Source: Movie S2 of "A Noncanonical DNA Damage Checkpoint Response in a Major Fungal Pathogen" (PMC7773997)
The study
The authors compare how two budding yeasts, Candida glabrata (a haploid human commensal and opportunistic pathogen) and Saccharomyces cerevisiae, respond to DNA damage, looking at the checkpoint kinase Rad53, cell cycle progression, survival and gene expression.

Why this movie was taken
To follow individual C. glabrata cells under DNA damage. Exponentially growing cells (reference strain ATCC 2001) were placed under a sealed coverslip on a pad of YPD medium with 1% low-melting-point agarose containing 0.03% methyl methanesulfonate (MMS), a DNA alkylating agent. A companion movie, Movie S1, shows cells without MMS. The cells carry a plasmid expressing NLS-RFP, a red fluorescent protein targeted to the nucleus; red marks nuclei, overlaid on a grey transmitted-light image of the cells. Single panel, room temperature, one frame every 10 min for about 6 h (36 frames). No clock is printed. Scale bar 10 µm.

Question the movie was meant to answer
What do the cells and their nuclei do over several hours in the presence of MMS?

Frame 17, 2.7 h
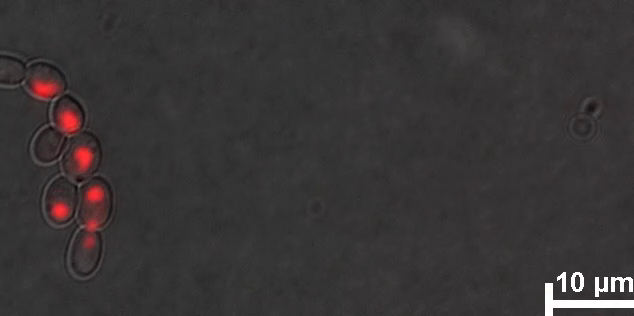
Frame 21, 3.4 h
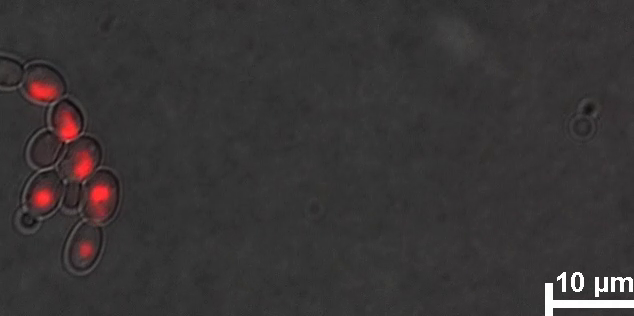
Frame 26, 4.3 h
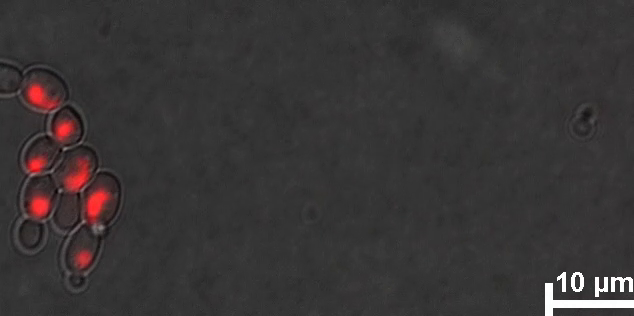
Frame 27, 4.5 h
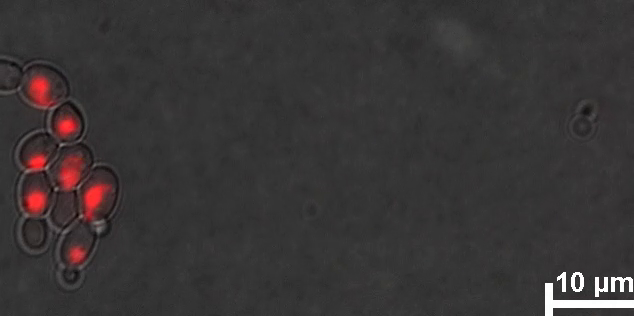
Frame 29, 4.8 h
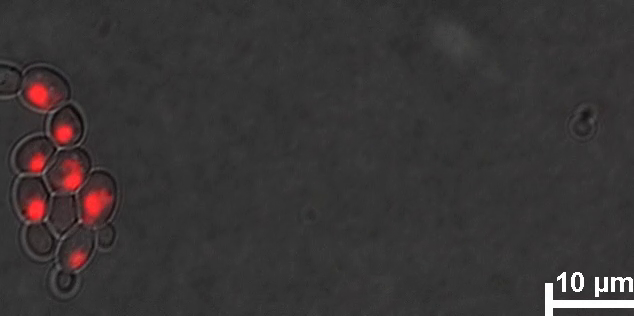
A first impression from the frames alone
A cell loses nuclear retention of NLS-RFP, recovers within one frame, then rebuds and later bursts at the same pole. Seen: at 3.8 h NLS-RFP fills most of the cell, leaving dark rounded gaps, while the cell darkens and narrows. At 3.9 h the signal is back in a nucleus and the outline is normal. A refractile knob sits at the old neck from 3.6 h; it becomes a bud, and the cell spills material beside that bud at 5.1 h. Established: NLS cargo returns to the nucleus after leakage only if the envelope, pores and energy supply work again. Inference: this may be a sublethal loss of turgor or a plasma-membrane breach at the neck that was resealed, with nuclear retention failing as a consequence. A primary nuclear envelope rupture after the strained mitosis is the alternative. Reversible whole-cell leakage between an unequal mitosis and death is not predicted by a simple checkpoint account.

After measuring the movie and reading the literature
A damaged yeast cell shrinks, leaks nucleus, recovers
In one yeast cell exposed to a DNA-damaging chemical, a nuclear marker spread through the whole cell as the cell darkened and shrank by about a fifth; ten minutes later it looked nearly normal, and about 80 minutes after the leak it burst.

The cause of this event cannot be tested here: there is no permeability dye, envelope marker, fast imaging or second MMS movie, and reversal is seen in one cell of about eight.

The movie shows C. glabrata cells that keep budding and dividing in MMS. The end cell divides its nucleus unevenly at about 2.6-3.1 h, has a new bud beside the old neck by frame 22 and bursts at frame 31. The source paper describes this sequence and arrows this cell. It does not describe frame 23, which falls between the 30-min panels of its Fig. 4B.

In that frame the nuclear reporter spreads through the cell. Its peak falls from 216 to 182, the share in the brightest tenth of pixels falls from 0.35 to 0.20, and the summed signal stays put, though clipping in adjacent frames could hide a modest loss. The cell darkens, and a fixed outline fitted to each frame shrinks from 1571 to 1266 pixels, then returns to 1496; a control cell does not shrink. Neighbours are unchanged, so focus or registration faults do not explain it. A detector for dark, red-filled cytoplasm gives 381 pixels here, at most 76 in other frames before frame 33 and at most 98 in untreated cells. The result holds within this movie in eight of nine threshold settings; it fails in the strictest.

A second cell enters a similar state at frame 33 as the cell beside it empties, and does not recover before the movie ends. So two of about eight cells enter, and one of two leaves. Outright lysis looks different, with most reporter lost. The state is not shown to lead to lysis: one of two bursting cells had no earlier sampled leak, and the end cell passed the detector as normal just before bursting.

The first reader's observation is confirmed and the interpretation partly supported. Volume loss together with nuclear leakage favours a whole-cell failure of turgor over an envelope hole alone. A breach, its site, its resealing and any part played by MMS are inferred. The knob is probably the young bud, since untreated buds start similarly, and the shared pole is expected from axial budding.

The nearest known case is temporary deflation in fission yeast channel mutants. Shrinkage at death and repair of membrane wounds in budding yeast are also known. What is left as new is the loss and return of nuclear retention with the shrinkage, in one cell. It deserves a repeat with propidium iodide, fast imaging and osmotic support.

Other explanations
1. Transient energy, pH or ion crisis without a breach, 20%. For: reporter kept, quick reversal, dense look. Against: one cell only, medium unchanged; nothing measured directly.
2. Primary nuclear-envelope rupture after the unequal division, shrinkage secondary, 15%. For: strained division with a streak through the neck, frames 16-19. Against: does not predict a 19% smaller, darker cell; but the two changes share a frame, so order cannot be tested.
3. Vacuole rupture or acidification, 10%. For: hole and granule. Against: no marker; 10-min recovery would be surprising.
4. Imaging or phototoxic artefact, 5%. Focus, registration and splice faults are unlikely, since neighbours are unchanged. Phototoxicity is not excluded, though Movie S1, apparently imaged alike, has no case.
5. Ordinary mitosis: insufficient; nuclei dividing in Movie S1 stretch or dim without a darkened, filled cell.

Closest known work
Nearest: PMC11277609 (opened): fission yeast pkd2-81KD includes 'deflated' cells that shrink temporarily in rich medium; the pkd2 myo2 double mutant lyses more. Same: spontaneous reversible deflation. Differs: channel mutant, other species, no DNA damage, no nuclear reporter described in the passage. Left as new: nuclear reporter lost and regained along with the shrinkage, in one MMS-treated C. glabrata cell.
PMC8689514 (opened): S. cerevisiae cells shrink 25-28% at death, with propidium iodide entry; terminal, stationary phase.
PMC12975127 (opened) and PMC10950784 (opened): budding yeast repairs laser or SDS membrane damage; passages read report no NLS leak.
PMC8703914 (opened): wsc1 null zygotes lyse, generally with a small bud, rescued by sorbitol; no recovery.
PMC3835318 (opened): osmotic volume loss slows diffusion and nuclear transport of Hog1; not whole-cell leakage.
PMC4676927 (opened): yeast subpopulations reversibly damaged by heat.
PMC6461442 (abstract only): nuclear-envelope surveillance in yeast; background to rival 2.

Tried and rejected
Focus, registration and repeated-frame faults: neighbours unchanged. The first 25% area drop: replaced by 19% from a fixed outline with control cell D. Apparent growth of cell U: contour error. Knob as wound: not needed. Gross protein loss at frame 23: not seen, and the same measure catches the burst. Detector thresholds varied: holds in eight of nine settings within Movie S2. Lead-up to lysis as a general rule: 1 of 2 bursts only, dropped. Ten searches found no report of reversible NLS leakage with shrinkage in yeast under MMS; that is weak evidence of absence.

